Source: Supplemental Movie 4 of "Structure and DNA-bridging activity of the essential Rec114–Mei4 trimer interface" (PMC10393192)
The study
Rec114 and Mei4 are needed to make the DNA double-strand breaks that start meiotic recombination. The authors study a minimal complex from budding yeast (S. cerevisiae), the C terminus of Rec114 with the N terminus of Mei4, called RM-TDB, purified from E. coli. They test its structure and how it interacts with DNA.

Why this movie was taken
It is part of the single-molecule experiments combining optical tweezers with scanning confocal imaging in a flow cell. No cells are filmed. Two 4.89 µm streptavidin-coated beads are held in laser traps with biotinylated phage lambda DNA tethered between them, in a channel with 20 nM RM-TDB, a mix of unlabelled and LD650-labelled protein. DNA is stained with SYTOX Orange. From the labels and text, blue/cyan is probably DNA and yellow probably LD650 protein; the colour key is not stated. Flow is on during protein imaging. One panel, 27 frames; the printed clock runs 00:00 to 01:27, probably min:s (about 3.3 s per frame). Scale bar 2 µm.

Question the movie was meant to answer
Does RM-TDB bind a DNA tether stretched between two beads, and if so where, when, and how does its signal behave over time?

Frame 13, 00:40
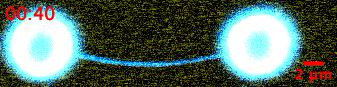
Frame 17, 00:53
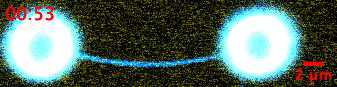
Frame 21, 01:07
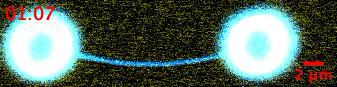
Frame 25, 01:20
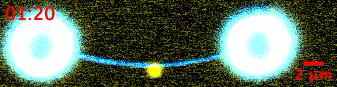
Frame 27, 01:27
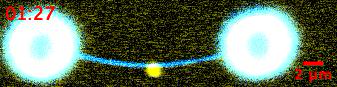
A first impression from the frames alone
The captured body appears to contain little or no stained DNA. Frames: away from its contact with the tether, the body shows LD650 alone. Mixed signal appears only where it overlaps the duplex, whereas the beads show both signals together. Inference: the body does not look like a DNA-protein cluster shed from a bead or built on a loose strand. It may be protein that assembled without DNA, or a phase that excludes SYTOX Orange. This narrows the origin left open in the notes and matters because the native assemblies are thought to form with DNA. The merged display could hide weak DNA signal.

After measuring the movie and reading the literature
Captured protein lump shows almost no stained DNA
In the one capture event filmed, a lump of Rec114–Mei4 protein caught by a stretched DNA molecule shows no detectable DNA dye in its core, as the authors already say of such spots, but the contrast-clipped movie cannot prove that it is free of DNA.

Untested first: raw dye counts, nuclease treatment and a DNA-free channel are what would settle composition, and none can be had from this movie. There is one event.

The movie shows one DNA molecule held between two beads while labelled Rec114–Mei4 minimal complex flows past. In frame 25 a bright protein body appears at full size on the tether and stays to the end. Does it carry DNA?

The observation holds in 3 of 3 frames. The body is centred about half a micrometre downstream of the duplex. Blue in its inner core is 4, 7 and 4 display levels, against 12 ± 4 there before arrival; the tether peaks near 248. Adding known DNA colour to synthetic bodies shows that about 10 levels, 4% of the tether's displayed peak, would have been noticed. As a positive control, 73 of 74 LD650-positive detections in Movie 2 have blue of 100 or more.

Three things count against a clean result. The movie is contrast-clipped, and its background blue is mostly codec leakage from the protein channel (r = 0.90), so weak DNA signal could be lost. The body has a faint blue rim (27-39); DNA-free controls reach 31-33, leaving frame 27 unexplained. Tether stain at the contact is low in two of three frames, which quenching or shielding could produce. So the result is "much less displayed stain than the tether", not "no DNA".

The best reading, an inference, is that flow delivered a rare preformed protein assembly, probably a non-specific aggregate, and the tether caught it. A cluster on a loose lambda strand is unlikely, because loose strands stain well in Movie 2. A condensate on trace nucleic acid, or DNA darkened by dye exclusion or quenching, remains possible.

The paper already says this. Such foci show little or no locally condensed DNA, are inferred to be pre-existing assemblies, and are plausibly non-specific preformed aggregates; trace nucleic acid is one listed alternative. Fig. 5G shows what appears to be this event in the protein channel alone. Fig. S12B shows another focus with separate DNA and protein kymographs and a crosstalk control. What remains is a spatial detail from one body: its off-duplex core also lacks visible stain. That fits the authors' preferred account and modestly disfavours a DNA-rich condensate. Interest is low.

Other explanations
1. Nucleoprotein condensate on trace carry-over nucleic acid, too little or too short to stain (about 17%). For: left open by the paper; black-clipped display; unexplained rim excess in frame 27. Against: the paper's condensates have cores rich in both DNA and protein (Fig. 4D), whereas this core is not raised in blue.
2. DNA present but dark, through SYTOX exclusion or quenching by dense LD650 (about 12%). For: SYTOX Orange binding depends on DNA tension; blue at the contact low in frames 25-26. Against: contact blue normal in frame 27 (1165 vs 1137 ± 77); protein-coated DNA in Movie 2 stays blue; Cy3-DNA is bright in LD650 cores, though that dye is covalent and does not test SYTOX exclusion.
3. Rapid condensation from 20 nM protein on tether slack between frames (about 4%). The paper does not exclude it. Against: most of the body lies off the duplex with no DNA brightening.
4. Cluster shed from a bead or built on a loose lambda strand (about 2%). Dangling strands stain well in Movie 2, so a full-length one should show.
5. Display artefact creating the body: rejected. It is present in three frames and Fig. 5G shows what appears to be the same focus; channel crosstalk is negligible by the laser-off test in Fig. S12B.

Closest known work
PMC10393192 (source; opened by passages): nearest known result. Same kind of event and same conclusion. What is left over is only a spatial detail, that the off-duplex core of this one body lacks visible stain; the trace nucleic acid option stays open as in the paper.
PMC9882322 (preprint; opened by passages): same wording.
PMC4557362 (opened by passages): tension-dependent intercalator binding including SYTOX Orange; bears on the dark-DNA rival, no condensates.
PMC13233820 (not opened; search abstract only): Mre11/MRX condensates are DNA-dependent; different protein.
PMC8299390 (not opened; search abstract only): ParB in optical tweezers with confocal; DNA condensation, not described as capture of preformed bodies.

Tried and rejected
Blue rim as a DNA shell: mostly reproduced by DNA-free controls, though frame 27 remains above them; not claimed. Loss of tether stain at the contact: low in frames 25-26, normal in 27; not claimed. Wide-window rise in frame 27: absent from the inner core. Frame 10 streak as a DNA-free particle in transit: one scan line, mean R 157 and B 84, and background blue follows red (r = 0.90), so uninformative. Beads as a two-colour control: saturated in both, so the first reader's bead comparison adds little. Movie 1 yellow particle: cut by the frame edge beside a bead, weak support.

